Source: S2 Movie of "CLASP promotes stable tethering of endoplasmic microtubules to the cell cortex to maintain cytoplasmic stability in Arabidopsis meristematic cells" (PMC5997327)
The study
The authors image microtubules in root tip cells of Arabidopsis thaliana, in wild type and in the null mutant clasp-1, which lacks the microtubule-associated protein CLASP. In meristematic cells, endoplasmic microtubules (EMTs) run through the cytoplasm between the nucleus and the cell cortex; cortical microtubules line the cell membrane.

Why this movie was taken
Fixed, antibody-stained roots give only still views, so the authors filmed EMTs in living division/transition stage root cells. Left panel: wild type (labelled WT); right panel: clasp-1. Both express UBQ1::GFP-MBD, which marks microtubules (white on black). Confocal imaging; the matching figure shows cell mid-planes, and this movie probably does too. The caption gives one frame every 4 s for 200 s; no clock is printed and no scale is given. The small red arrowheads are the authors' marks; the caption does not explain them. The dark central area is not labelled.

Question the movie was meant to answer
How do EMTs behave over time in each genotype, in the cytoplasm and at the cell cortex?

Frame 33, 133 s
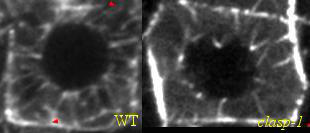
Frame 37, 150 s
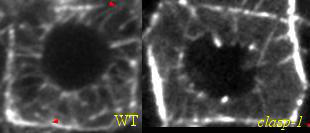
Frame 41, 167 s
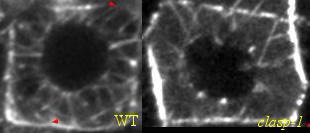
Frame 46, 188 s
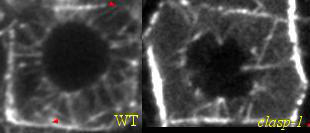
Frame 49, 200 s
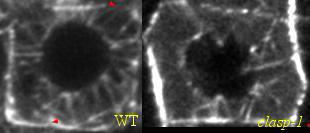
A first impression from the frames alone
A diffuse triangular patch of GFP-MBD forms and then resolves into a branched cluster that puts out an arm. Seen: short EMTs at this edge blur together at 150-154 s, a hazy wedge with drawn-out corners persists at 158-179 s, and it sharpens into a branched cluster by 188 s with an arm toward the side wall by 192-200 s. The haze is not a filament or a point focus. Inference: it could be a group of very short microtubules forming a local organising site, a sheet of microtubules on the sloping nuclear envelope, or polymer below the plane rising into focus. Another diffuse patch at 62-83 s at the nuclear edge higher up also precedes a clear EMT.

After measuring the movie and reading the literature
Hazy microtubule wedge sharpens at nuclear edge
At the edge of the nucleus in one clasp-1 root cell, a hazy wedge of microtubule label appeared within about 12 seconds, stayed for about 20 seconds, then sharpened into a small cluster with an arm; it was seen clearly once, and one plane of focus cannot tell whether microtubules grew there or came into view.

The test that would settle the cause, z-stacks with EB1 or a gamma-tubulin marker, cannot be run on this single-plane movie. What follows separates what is seen from what is inferred.

Seen: in one clasp-1 cell a hazy, three-cornered patch of microtubule label forms at the lower right nuclear edge. Its signal rises about sixfold between 146 and 158 s, stays level to about 179 s, then rises again as it sharpens into a branched cluster with an arm. It is about twice as wide as sharp microtubules nearby, though one fainter filament was nearly as wide. Drift, splicing, saturation and whole-image defocus do not explain it.

The count is small. Of two hazy patches in this cell, one gave this sequence. The other, at 62-83 s, does not precede a new microtubule: that arm was already there for about 40 s, and a sharp kinked cluster turned hazy as the dark nuclear edge retreated. Haze can follow a resolved cluster as well as precede one.

In S6, probably wild type, a faint wedge at a nuclear edge becomes a bright focus and opens into a Y with arms before fading. It resembles patch A only in part, and its blue channel also brightens. So the event is probably not special to the mutant, but no rates could be compared because the detectors failed to isolate haze.

Inferred: the likeliest reading, at about even odds, is a small fan of endoplasmic microtubules on the sloping nuclear surface coming into the plane. The nuclear outline makes its largest step as the patch begins while the walls stay steady, and a separate fragment appears nearby. Against this, the nuclear edge at the patch itself hardly moves, the second patch has no matching step, and blurring the later cluster improves its match only from 0.92 to 0.94. The patch holds label equal to roughly 17-50 pixels of ordinary microtubule, so a few short ones suffice. Local growth is a serious rival at about one in three.

The source paper says these microtubules assemble on the nuclear surface, but the text and figures looked at (Figs 1-3, S2 Fig) do not describe or plot the patch. The nearest paper opened, PMC3212562, already showed GCP2 puncta around the nucleus and EB1 spots leaving its surface in such cells. What remains new is one clear time course of a haze that resolves, most simply an unresolved view of known nuclear-surface microtubules.

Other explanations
1. Local burst of nucleation or growth of short microtubules at the nuclear surface, about 33%. For: sixfold signal rise in 12 s, then an arm; similar order in the S6 event; perinuclear GCP2 and EB1 emergence are known in these cells. Against: 1 of 2 patches only. Signal per px of measured EMTs in this cell is 108-310, so the patch equals about 17-50 px of EMT (about 2-5 um if 0.1 um/px, a scale inferred from nuclear size). Gaining most of it in 12 s needs several ends growing together, or polymer arriving from outside the plane. Not separable here.
2. Collapse or swing of the two pre-existing short EMTs into one spot, about 11%. For: both lie there at f32-36 and the lower fades as the patch rises. Against: integrated signal goes well beyond the object measured before, though that measure took only the largest connected object.
3. Aggregate, membrane or vesicle carrying label, about 6%. Against: it resolves into filaments. In S6 the blue channel also rises from 13 to 28 at f15-19, so membrane or bleed-through is not excluded for that event.
4. Noise, compression or whole-frame defocus: not supported.

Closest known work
Nearest: PMC3212562 (passages opened). Same: Arabidopsis root division-zone cells, GCP2-GFP perinuclear puncta, EB1b spots emerging at the nuclear surface and heading to the cortex (Fig. 3F, Movie S2). Different: other markers, not clasp-1. Left as new: only the time course of a hazy wedge that sharpens into a cluster, seen clearly once.
PMC3842039 (passages opened): perinuclear microtubules nucleate from gamma-tubulin complexes on the nuclear envelope; AtGIP1 dots at minus ends of some. Different: no time course of this kind in the passages read.
PMC5997327 (source, opened): EMTs assemble on the nuclear surface; patch not described.
PMC3916773 and PMC6002977: not opened, search abstracts only.

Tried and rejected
Two detectors for thick or hazy objects at the nuclear edge failed to isolate haze: patch A scores no higher than ordinary foci in clasp-1 or broad WT bases (52 against 34-55), so no event rate or WT/clasp-1 comparison can be given. The blur match was dropped as evidence because the unblurred cluster matches nearly as well. First S6 measurement hit a cell wall and was discarded; redone in a check. Whole-stage focus shift: no support. Not run: nuclear-outline test for the S6 event; search of all S6 nuclei. Literature searches gave nothing closer than PMC3212562.

